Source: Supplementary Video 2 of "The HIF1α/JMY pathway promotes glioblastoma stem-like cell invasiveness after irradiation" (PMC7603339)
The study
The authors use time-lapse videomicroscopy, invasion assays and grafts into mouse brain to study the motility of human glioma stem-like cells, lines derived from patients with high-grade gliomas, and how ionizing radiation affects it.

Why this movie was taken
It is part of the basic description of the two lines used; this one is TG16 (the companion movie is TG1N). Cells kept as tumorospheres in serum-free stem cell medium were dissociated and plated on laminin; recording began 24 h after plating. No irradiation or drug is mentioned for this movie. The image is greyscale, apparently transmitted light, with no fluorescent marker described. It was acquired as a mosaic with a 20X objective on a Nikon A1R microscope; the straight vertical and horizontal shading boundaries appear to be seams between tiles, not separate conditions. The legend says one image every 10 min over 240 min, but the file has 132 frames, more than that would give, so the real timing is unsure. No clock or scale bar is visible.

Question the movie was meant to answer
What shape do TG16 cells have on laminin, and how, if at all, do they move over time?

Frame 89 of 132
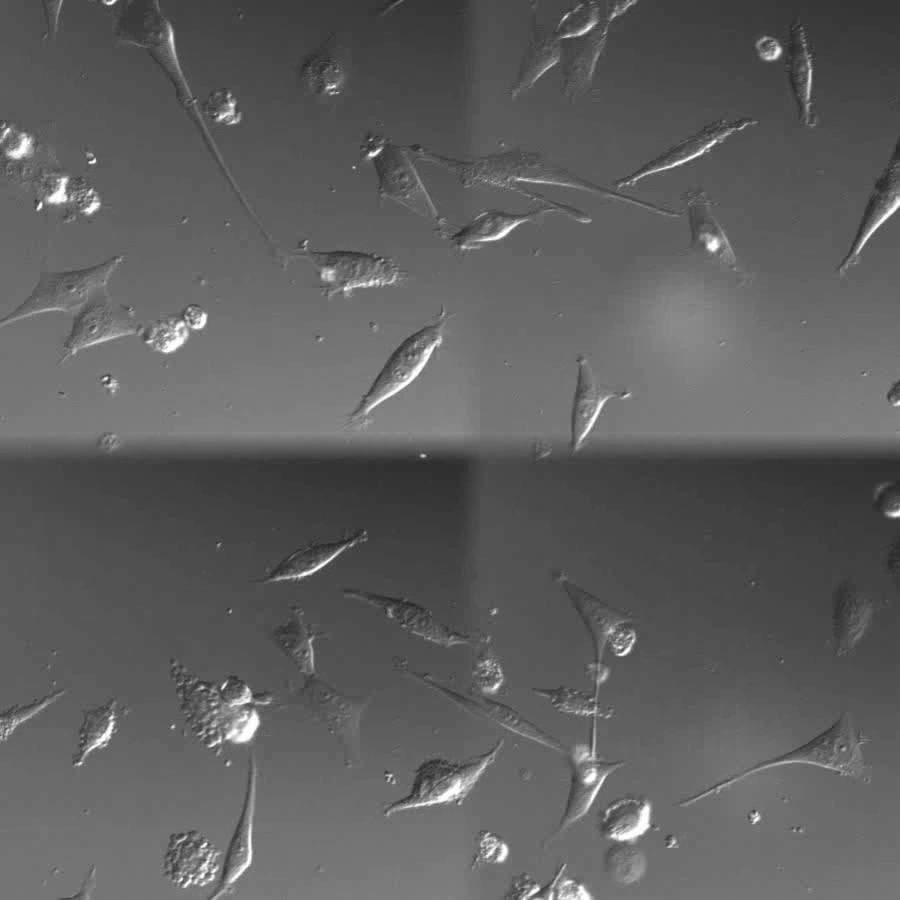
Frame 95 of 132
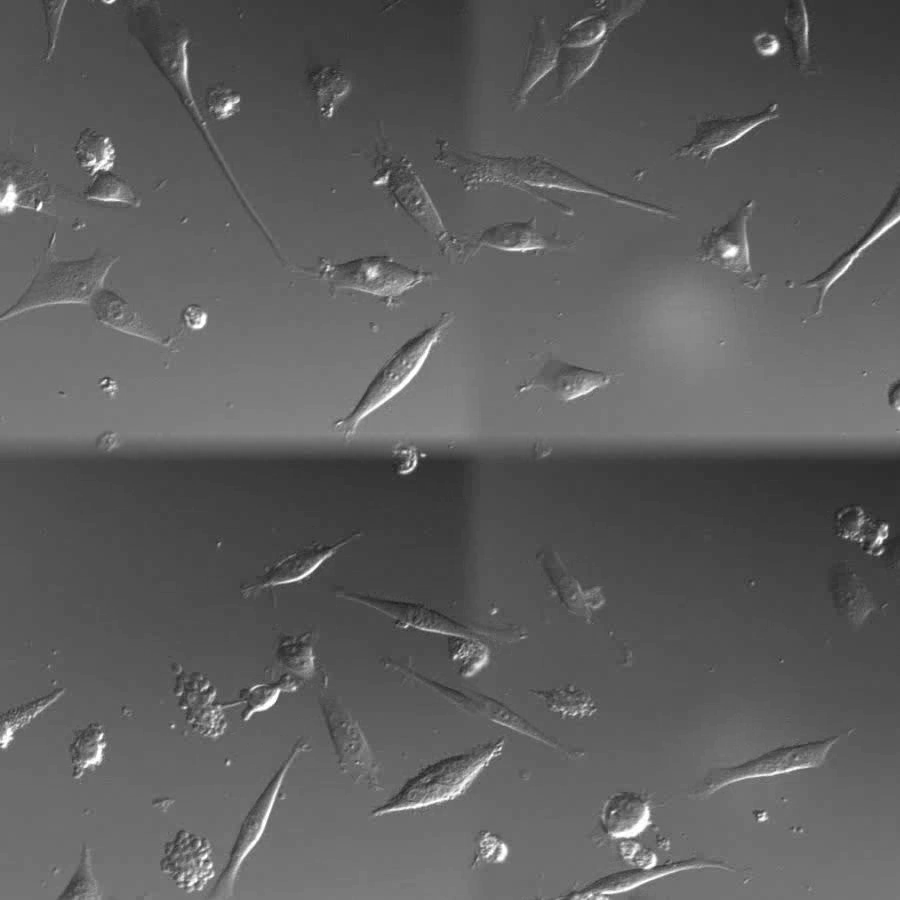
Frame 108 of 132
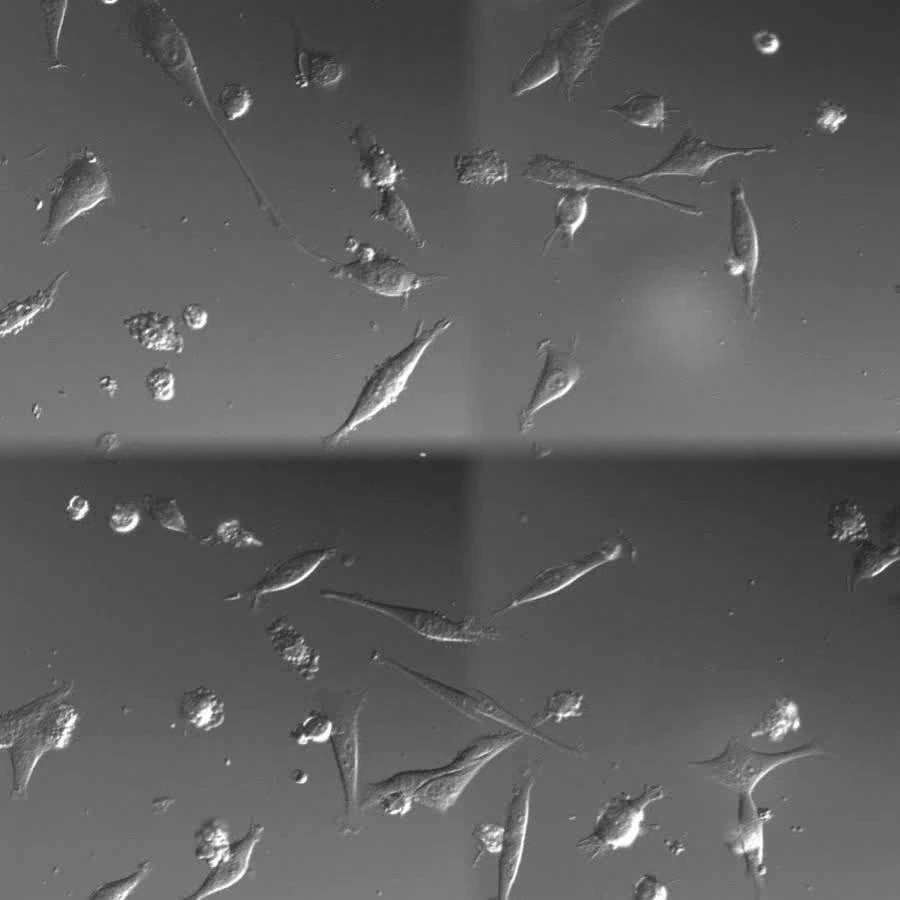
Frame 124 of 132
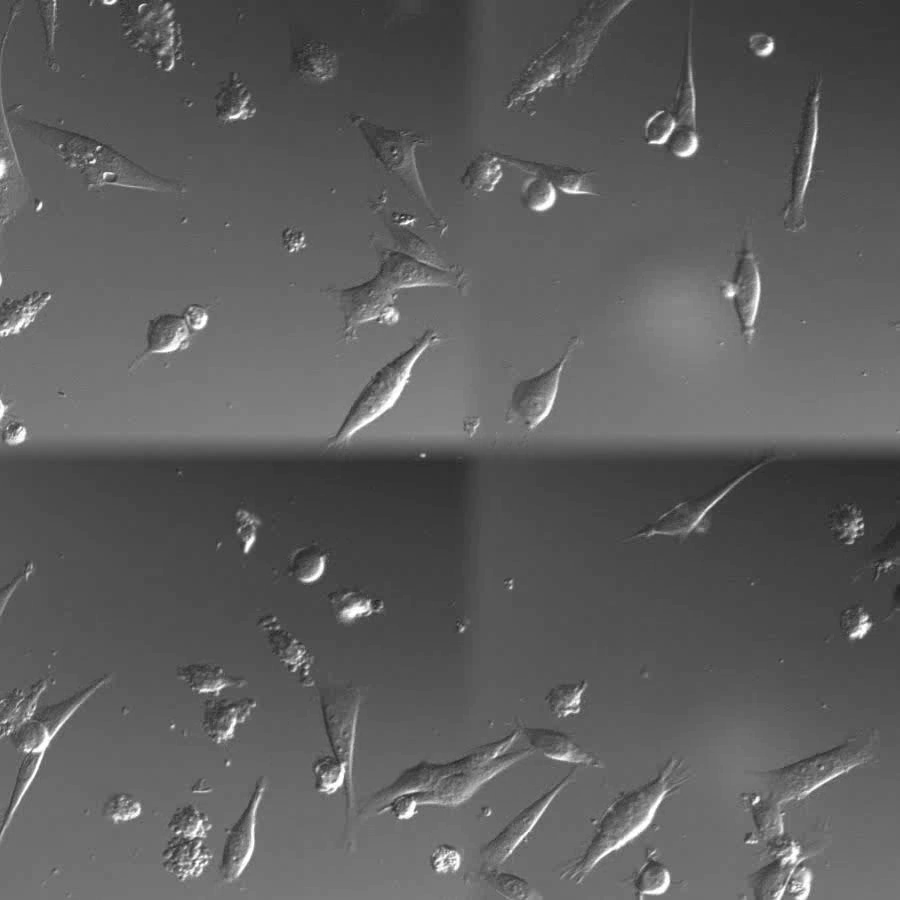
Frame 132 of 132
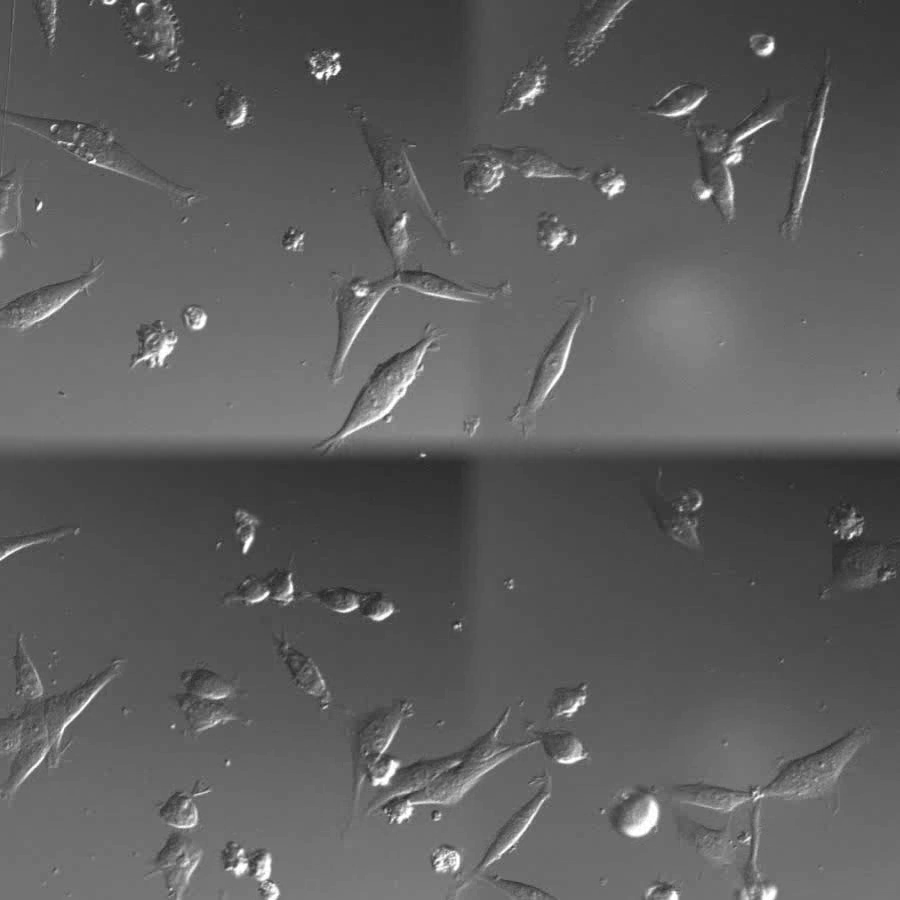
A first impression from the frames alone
The long process is lost as its contact partner rounds for a probable division; it beads, and its parent turns cobbled. Seen: the line is intact at 108. At 109 it is gone, the contact cell is a smooth sphere, and beaded remnants lie along the old track. By 113 the partner is two bodies. The remnants gather into a small rough body still present at 132, and the parent body is cobbled from 109 on. Inference: a partner's mitotic rounding may cut or release a long intercellular process, and sudden loss of tension or membrane damage may set off blebbing in the parent. This suggests division could remodel a glioma cell network and leave anucleate fragments. It is one event, and coincidence is possible.

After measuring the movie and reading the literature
A severed glioma cell arm survives as a fragment
In one event, a cultured brain tumour cell lost a long arm in the same frame step in which the neighbour it touched rounded up to divide; the cell turned blistered and a stranded piece of arm shrank into a small blistered ball, but the movie cannot say whether the division caused it.

What cannot be tested comes first: rounding of the neighbour, loss of the process and blebbing of its owner fall in one frame interval, so this movie cannot give their order, and cause is untested. The record is one event in one movie.

A TG16 cell at upper left carried a long process that reached a neighbour by about frame 45-54. Contact was intermittent: the neighbour moved off at about 85 and the process survived; at 107-108 a thin bridge joined them again.

Between 108 and 109 the neighbour became a smooth sphere, and was two bodies at 113. The process vanished over its proximal stretch, leaving a beaded strip on the distal track. The parent became covered in blebs, its texture rising from 6.5 to 14.3 while an empty box stayed near 5. Drift and splicing are excluded. The strip shortened in place from 96 to 36 px and kept about four fifths of its area. It behaves as one coherent contracting piece; that it lacks a nucleus is inferred, without a nuclear marker.

The authors state that TG16 cells alternate between elongated and blebbing forms, with 34.3% blebbing (Fig. S1). One other spread cell here turned wholly cobbled in one step beside a non-dividing neighbour and later respread. So the parent's change can happen without a dividing partner. It may also have been dying: it did not recover in 24 frames and shows a vacuole-like disc, although cobbling is often reversible in this line.

Evidence against that reading must be weighed. I viewed four roundings near an elongated neighbour. Two were in firm contact, and process loss accompanied or followed both: the index event, and a flank contact in which a process was lost one to two intervals after rounding but the cell did not bleb and partly regrew it. Two were not in firm contact: one had no effect, and in the other the long cell lost a process two intervals after rounding had ended in division. They are not valid negatives. Blebbing followed in one of two firm contacts. TG1N showed no such event among the 12 tracks viewed, a weak negative.

I favour a parent-intrinsic contraction or death that tore the process, with mitosis coincident (58%), over mitotic release (35%; 25% with forced blebbing). That isolated pieces bleb is known from cut amoebae and leukocytes, and that mitotic force can sever a cell's own fibres is known. What is left is one spontaneous glioma case. Deciding needs imaging every minute or faster, membrane and nuclear markers, counted contacts with dividing and non-dividing partners, and laser cutting of matched processes.

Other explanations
1. Partner's mitotic rounding released or pulled the process; about 35%, of which 25 points include forcing the parent to bleb. Counts over the 4 viewed roundings near an elongated neighbour: firm contact 2, process lost in 2 of 2 (index, same interval; flank case, sphere from 122, right process lost 123-124), neighbour blebbed in 1 of 2. In the flank case the sphere was at mid-body, loss came one to two intervals after rounding, and the process partly regrew. Not in firm contact 2: one cell whose tail had met the partner at 97 was apart by 100-101, rounded at 102 and divided by 104 with no effect on the partner; one cell rounded at 115 and divided by 118 near a long cell that was unchanged to 119 but lost its left process at 119-120, a late loss that is ambiguous. The two non-contact cases are therefore not valid negatives. The partner also moved away at about 85 without loss of the process, which shows that loss of contact alone does not break it.
2. Parent death, about 15% (inside the favoured 58%). For: no recovery in 24 frames, vacuole, beading as in dying cells (PMC4490561). Against: cobbling is reversible in this line; measured TG16 death at 0 Gy is 0.8-2.9%.
3. Strip is a retraction fibre of the partner, about 5%. Against: it lies on the parent's distal process.
4. Artefact, under 1%.

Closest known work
Nearest for the fragment: PMC4552846 (opened, passages): anucleate pieces cut from Dictyostelium or human leukocytes bleb vigorously while nucleate pieces migrate normally. Same: an isolated piece blebs. Differs: artificial cut, other cells, and here the nucleated parent blebs too. Left as new: one spontaneous case in a glioma line, coincident with a neighbour's mitosis.
PMC7603339 (source, opened): blebbing/bipolar alternation in these cells; no breakage found.
PMC7614879 (opened, passages): Ras-driven mitotic contractility severs the dividing cell's own retraction fibres. Differs: not a neighbour's process.
PMC10165398 (opened, passages): partial loss of adhesion triggers interphase rounding; no neighbour.
PMC4490561 (opened, passages): beaded protrusions in apoptotic monocytes, a death lookalike.
PMC12916726 (opened, passages): glioma microtubes in culture; passages returned do not describe breakage at division.
PMC7423972, PMC9103681, PMC7226329: abstract openings only.

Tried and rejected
New-cobbling detector: 133 candidates, those displayed mostly rounded cells moving into view or clusters; no base rate quoted, so the chance of coincidence is not quantified. Sphere template: 218 TG16 tracks, mostly false or floating cells, 24 displayed; no mitosis or contact rate quoted. Frame-to-frame correlation as a test of death: low and noisy, uninterpretable. Ridge measure valid only where the process is straight. My earlier statement that contact controls mostly go against the mitotic account was too strong: the two negatives lacked firm contact, and it is withdrawn.

